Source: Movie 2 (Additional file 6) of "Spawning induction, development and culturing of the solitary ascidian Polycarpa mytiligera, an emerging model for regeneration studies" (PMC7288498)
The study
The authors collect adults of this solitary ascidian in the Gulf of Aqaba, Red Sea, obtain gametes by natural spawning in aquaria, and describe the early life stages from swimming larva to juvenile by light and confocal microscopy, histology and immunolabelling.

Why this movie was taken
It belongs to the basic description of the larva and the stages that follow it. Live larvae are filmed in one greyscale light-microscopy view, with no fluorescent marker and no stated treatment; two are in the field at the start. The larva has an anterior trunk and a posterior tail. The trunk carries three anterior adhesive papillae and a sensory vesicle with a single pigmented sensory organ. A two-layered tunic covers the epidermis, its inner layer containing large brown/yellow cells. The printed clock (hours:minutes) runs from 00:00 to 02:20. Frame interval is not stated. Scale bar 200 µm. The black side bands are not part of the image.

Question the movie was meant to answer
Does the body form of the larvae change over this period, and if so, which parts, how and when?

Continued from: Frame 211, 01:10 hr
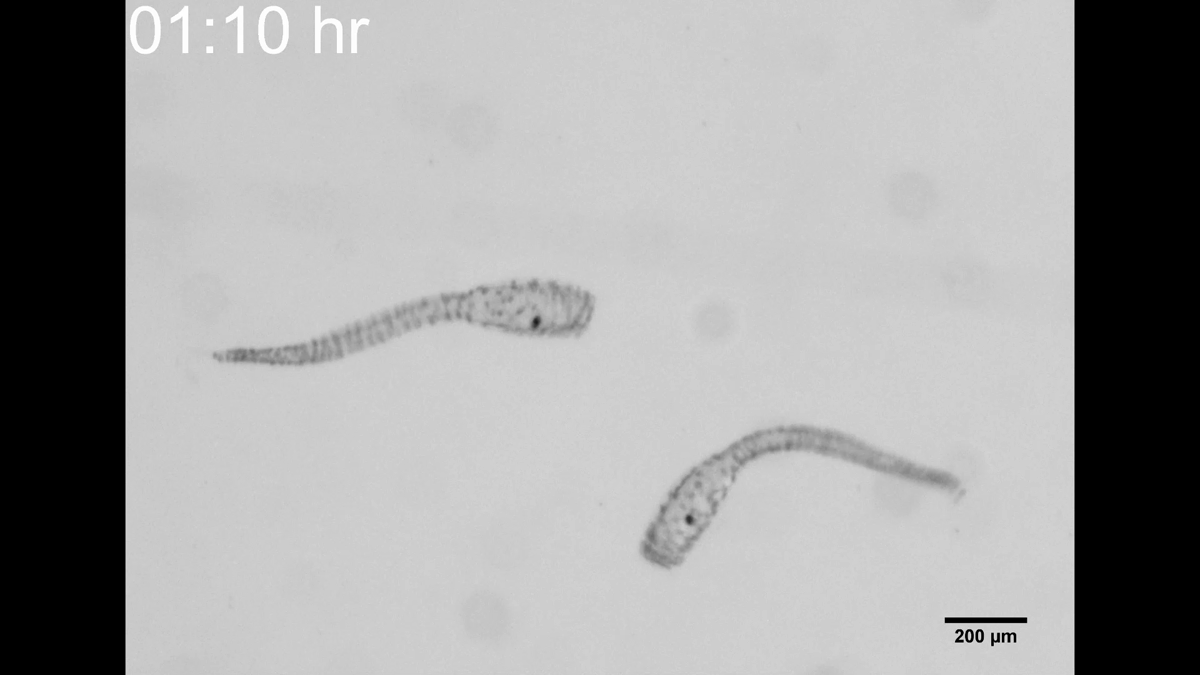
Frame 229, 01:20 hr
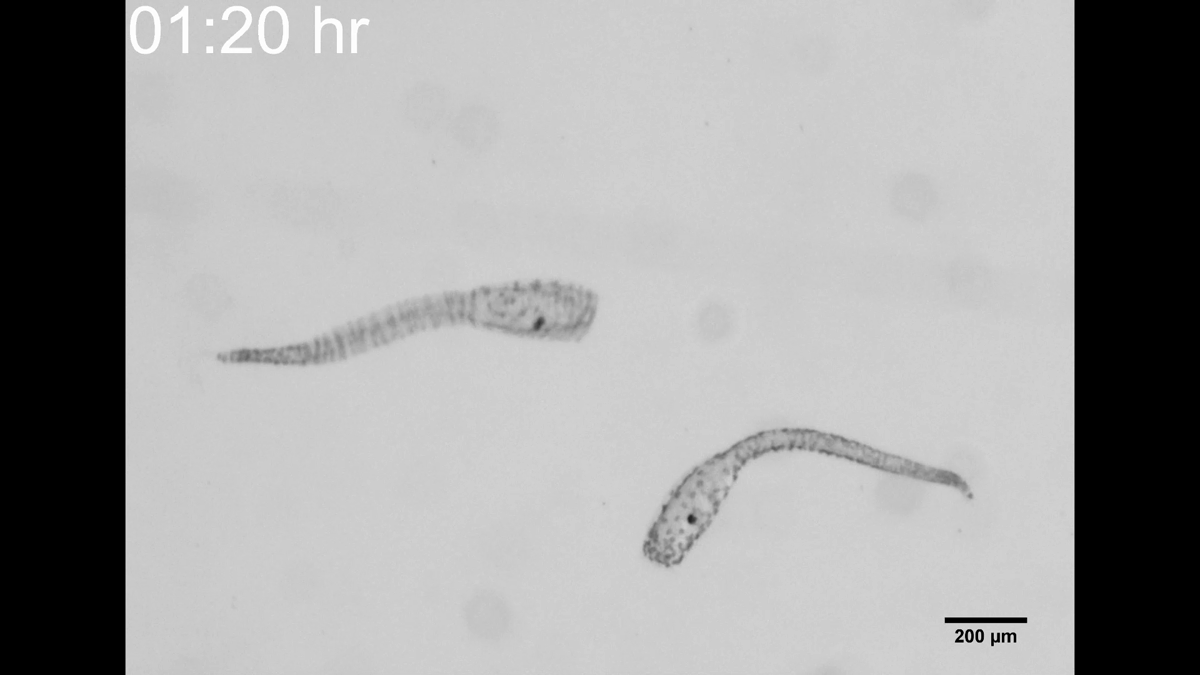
The lower larva has stopped flexing but keeps its deep arch, and its tail is still at full length. Most of its tunic cells, smeared crosswise at 01:10, are compact flecks again along the trunk and tail, and the hooked tip is back in its old place. Streaks that vanish while posture and outline stay the same were motion of a flexing body, so tunic folding is unlikely to have caused them in this animal. The bend itself was unchanged at both times, which suggests lasting muscle tone on the concave side, a curvature the body now rests in without active force, or the early bending that precedes tail absorption in Ciona (PMC7578030). Constant length gives no sign yet that the last is under way.

The upper larva is probably still beating in place: its streaks have lengthened in the middle of the tail, while the tail tip and rear trunk stay sharper, as expected near points that move little. Rising and fading streaks fit bouts of tail-muscle activity better than the tunic folds or sustained roll I once favoured. Neither larva shows resorption by 01:20.

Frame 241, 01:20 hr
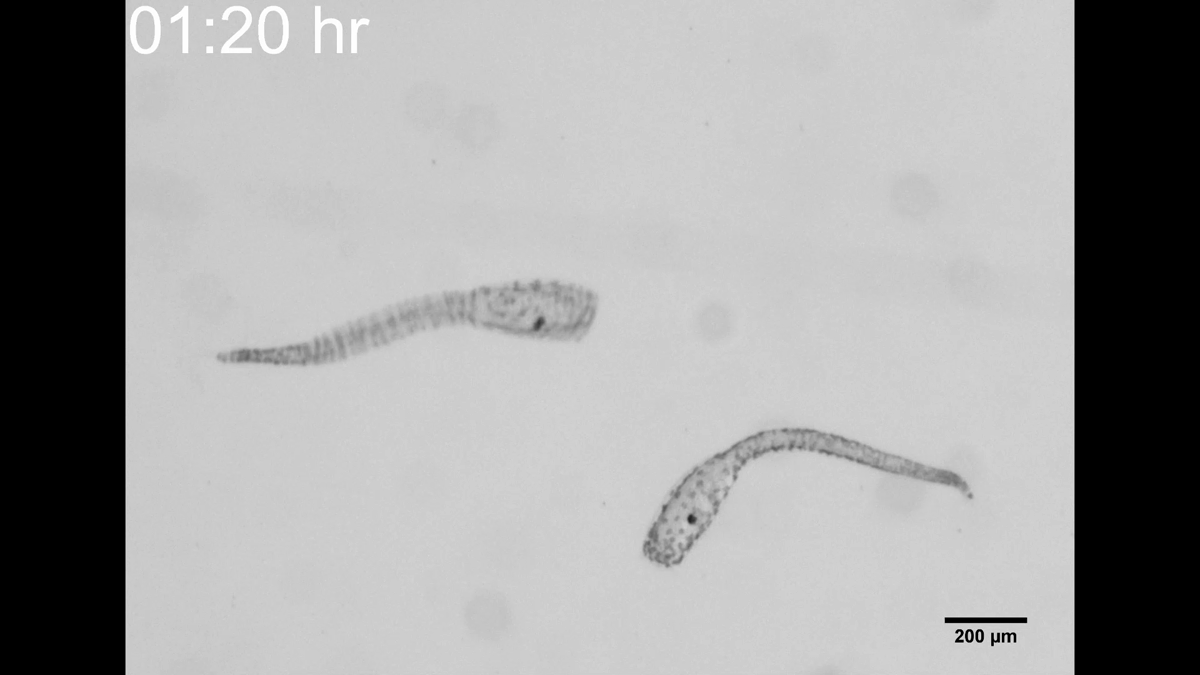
Neither larva changes here. The clock stays at 01:20 and the tunic flecks match one for one, so this is probably the same exposure held on screen, and it cannot show whether the lower larva's arch is actively held or simply rests in that curve. Both remain complete tadpoles with full-length tails.

Short crosswise bars remain along the arched part of the lower larva's tail. The tail edges there are crisp, so motion is a poor explanation. Similar bars crossed the tail base when the tail was straighter, so they are probably partly a standing pattern of tunic cells, epidermis or cell borders inside the tail, perhaps crowded further on the concave side, and do not by themselves indicate resorption.

In the upper larva, the pigmented organ is slightly drawn out, roughly along the slant of the streaks at the trunk front. That fits a trunk rocking as the tail flexes, though a small roll remains possible.

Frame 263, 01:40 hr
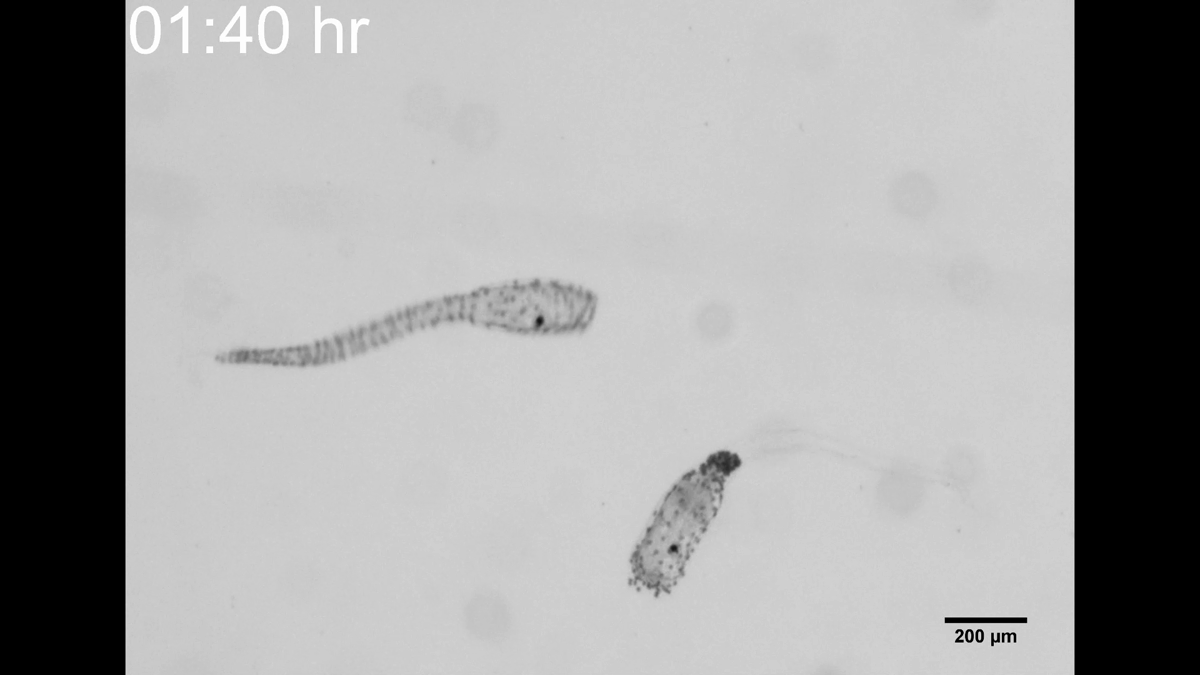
The lower larva has withdrawn its tail, so metamorphosis is visibly under way. By 01:30 the tail tip had slid about 40 µm out of its hook while the trunk crept forward, and at the trunk's concave rear flank tunic cells bunched and their gap from the body widened. By 01:40 nearly all of the roughly 0.6 mm tail had gone from outside the trunk, at least 50 µm per minute. That is too fast for cell death alone, so contraction of tail epidermis or notochord probably drove it. In Styela clava, tail regression takes about 15–30 minutes (PMC11988888), against 75–90 in Ciona (PMC7578030).

The trunk keeps its length, and a new diffuse dark mass at its rear is probably packed tail tissue. A faint double outline, about as wide as the tail, follows the old arch and at its far end still turns into the hook. It is probably the emptied outer tunic, so the hook was a fixed shape of the covering, not early retraction. The opaque cluster behind the trunk is probably inner-tunic pigmented cells swept forward and crowded together, and could hide a short stub. The empty sheath and absence of a severed tail argue against breakage. Pigmented cells also stand off around the front. The trunk moved about 80 µm forward, so firm papillary anchoring seems unnecessary.

The upper larva keeps its full tail, with shorter streaks, so the two are not synchronised.

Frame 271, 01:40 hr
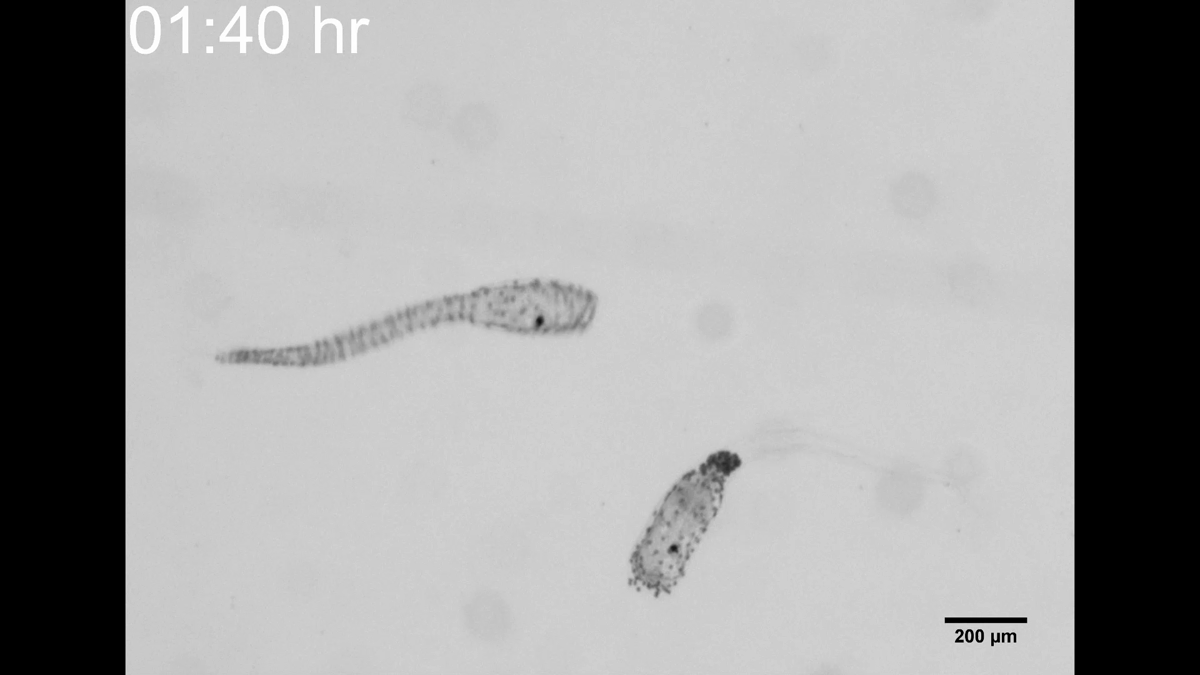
Neither larva changes here. The clock stays at 01:40 and the tunic flecks match one for one, so this is probably the same exposure held on screen. It cannot show whether the lower larva's tail tissue is still being packed into the trunk.

In that larva, the dark cluster behind the trunk, roughly 80 µm across, is made of rounded units about the size of the tunic's pigmented cells, which supports the reading that cells once spread along the tail have been gathered at its base. The faint double outline still seems free of such cells, as expected of an emptied outer tunic.

The upper larva remains a complete tadpole, and its crosswise streaks cannot be tested further in a held image.

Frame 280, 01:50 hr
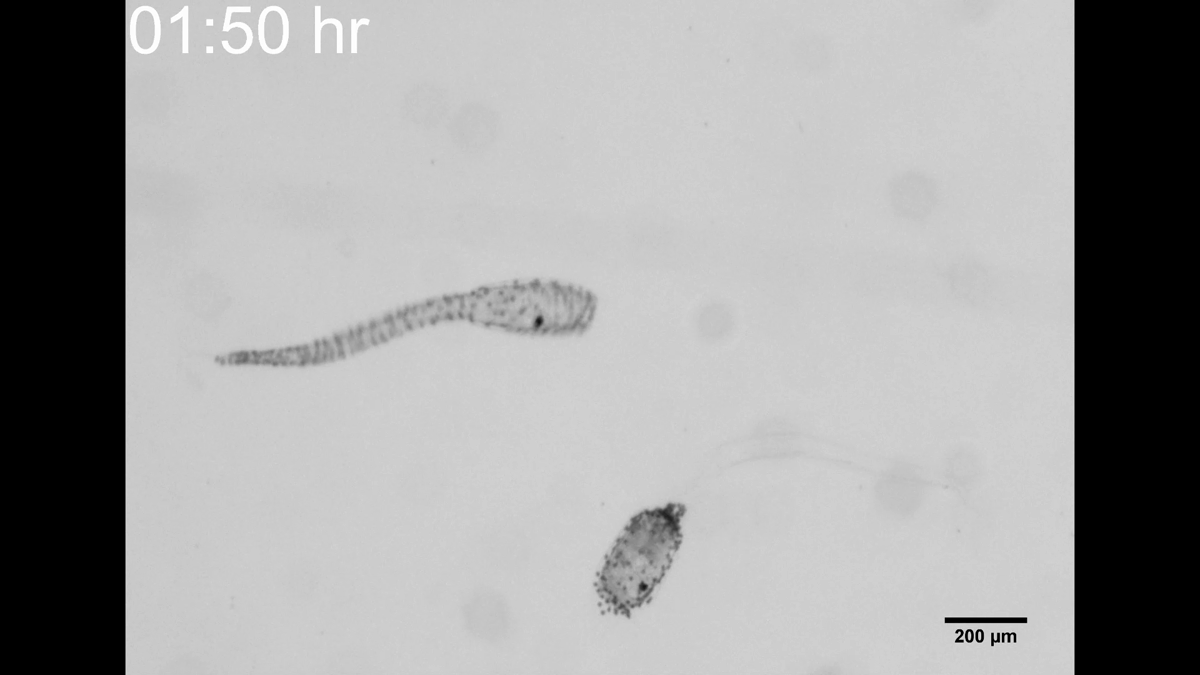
The lower larva is now compacting its trunk after tail retraction. The body shortened from about 400 to 310 µm, including the rear cluster, and widened from about 140 to 155 µm into a broader oval. The trunk itself shortened, so loss of the cluster alone cannot explain this. Contraction of the trunk epidermis is a likely driver, with incoming tail tissue adding to the width.

The cluster of pigmented tunic cells shrank to a small knob, probably because its cells are spreading onto the trunk, perhaps as a hidden tail stub finishes withdrawing. The rear half darkened further. That shade was already present while the cells were still clustered, so it fits tail tissue packed inside better than pigmented cells on the surface. The sensory organ now lies nearer the front and one side, from internal displacement or body rolling.

The anterior end advanced about 90 µm, but the faint sheath kept its arch, and a thinner continuation trails through the space the rear trunk left and still reaches the animal. This strengthens the reading of an outer tunic being left behind, although what pushes the animal forward is unclear. The upper larva remains a full-length tadpole.

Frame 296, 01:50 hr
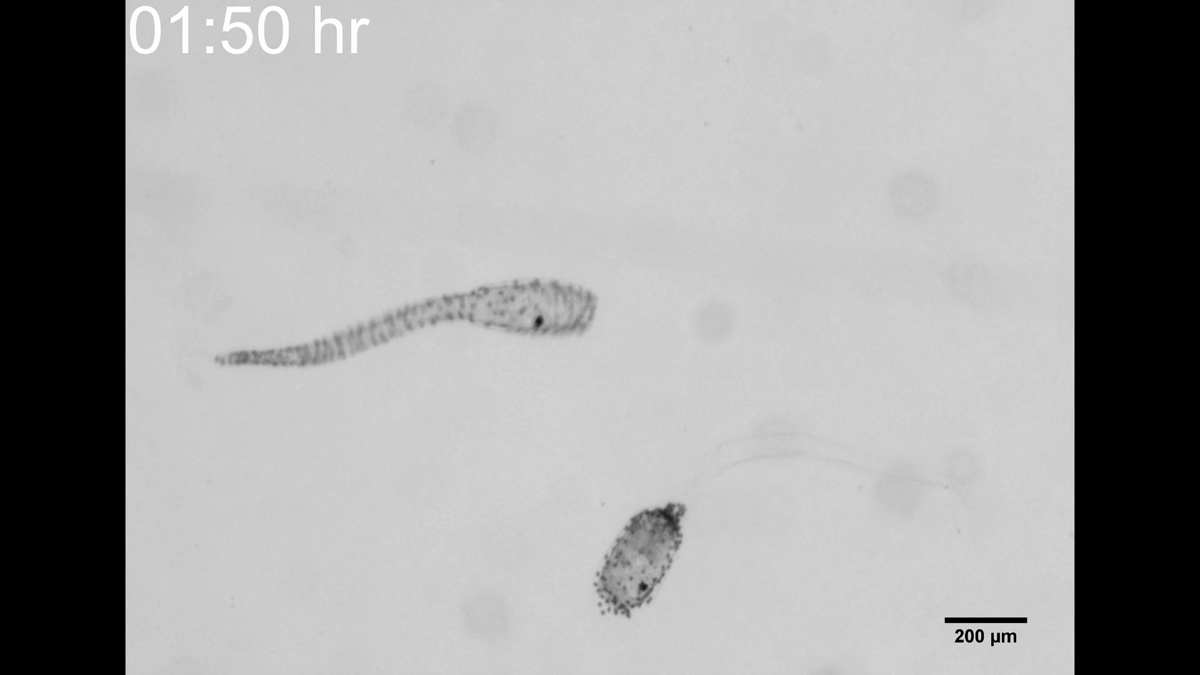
Neither larva changes here. The clock stays at 01:50 and the tunic flecks match one for one, so this is probably the same exposure held on screen, and it cannot show whether the lower larva's trunk is still compacting.

In that larva, rounded pigmented cells stand slightly clear of the body edge, most loosely at the front, where they had already begun to do so at 01:40. The body wall has probably drawn back from the inner tunic there as the trunk shortened, although cells carried forward within the tunic would look similar. The roughly 310 µm length in my last note includes this loose fringe, so the trunk beneath may be shorter still. The rear half also has a diffuse grey shade beneath the separate flecks, as expected of packed tail tissue inside.

The upper larva remains a full-length tadpole with streaks at its trunk front and mid-tail, giving no sign of resorption.

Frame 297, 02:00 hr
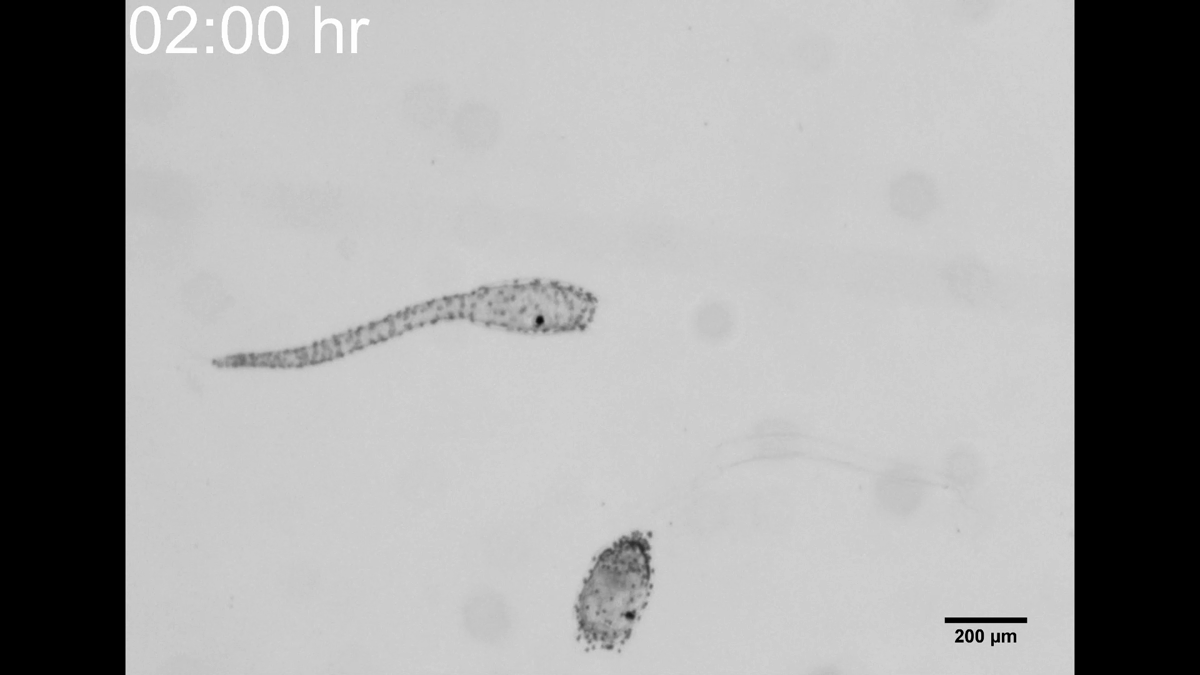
The lower larva has largely paused its shortening and is now smoothing its rear end. The body still measures about 310 µm with its fringe, so the rapid compaction seen before 01:50 has slowed, but it keeps broadening, from about 155 to 167 µm. The knob of tunic cells at the old tail base has opened into a loose cap of separate cells over a rounded rear, leaving little room for a tail stub. Beneath it lie a dark rear crescent, which could be crowded tunic cells or compacted tissue, and a diffuse shade that fits resorbed tail inside.

The animal advanced about another 100 µm while the empty sheath kept its arch. A very faint trail still runs from the sheath's open end along the path the trunk has left, so the animal seems to be sliding out of an outer tunic that has not clearly parted from it. Drift or tunic recoil might move it; the mechanism is not visible.

The upper larva keeps its full tail, but its streaks have mostly resolved into compact flecks and its pigmented organ is round again. This reversal without a change of outline strongly favours paused flexing over lasting tunic folds. It remains an unmetamorphosed tadpole at two hours.

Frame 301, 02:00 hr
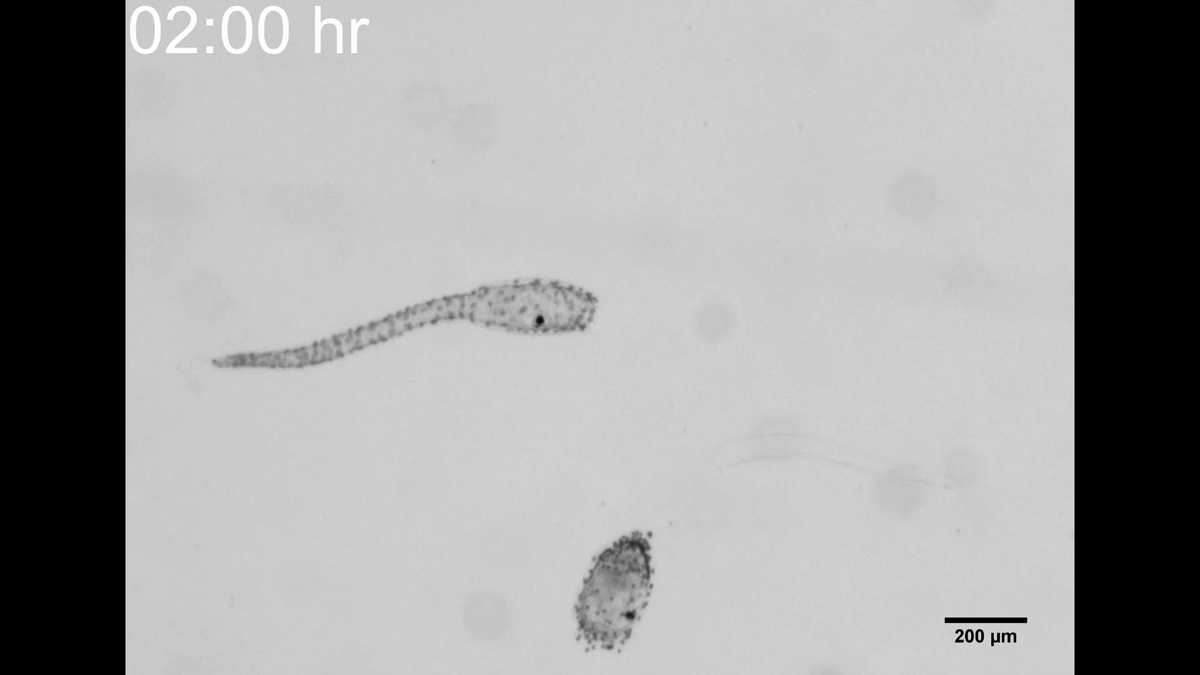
Neither larva changes here. The clock stays at 02:00 and the tunic flecks match one for one, so this is probably the same exposure held on screen, and it cannot confirm that the lower animal's shortening has paused.

In the upper larva, a thin, faint line runs just outside the pigmented cells along parts of the trunk. This is probably the outer tunic over the cell-bearing inner layer, and it supports reading the lower animal's cell-free sheath as outer tunic left behind. Short slanted marks remain at the upper larva's trunk front, so some flexing may continue there.

In the lower animal, the rear crescent is a narrow, nearly continuous dark band with rounded tunic cells outside it. A contracted body wall seen edge-on could also produce this, alongside crowded tunic cells or compacted tissue. The diffuse shade inside remains the better candidate for resorbed tail.

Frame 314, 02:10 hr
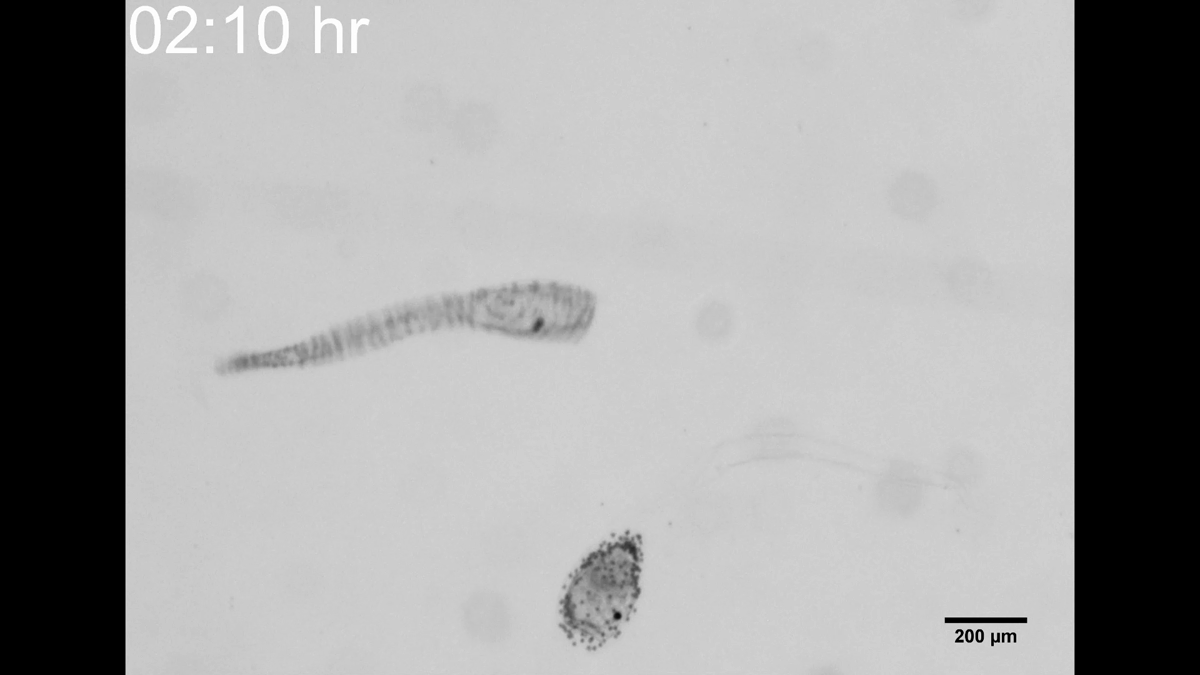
The tailless lower animal has almost stopped travelling while its pigmented covering loosens. Length stays near 300 µm with the fringe, width rises only slightly, and the body has shifted only about 30 µm, mostly sideways. Its pigmented tunic cells now form a looser halo around the front, one flank and the rear. The body inside may still be drawing in, or the tunic swelling, but no body wall is resolved beneath the outlying cells, so a gap is inferred rather than seen. The rear crescent has broken into shorter dark patches, with another near the front, which favours crowded tunic cells over an edge-on body wall, though a slight roll could contribute. The diffuse internal shade remains, consistent with resorbed tail tissue.

The upper larva has resumed flexing at full tail length. Its streaks have returned strongly, and those in the rear trunk curve around a nearly still point, as cells would on a trunk rocking about a pivot. Tunic folding would not produce this, so its tail muscle is probably still active. The front of the trunk, where the papillae lie, is smeared about 20 µm sideways, so firm attachment by the papillae seems unlikely in this animal too.

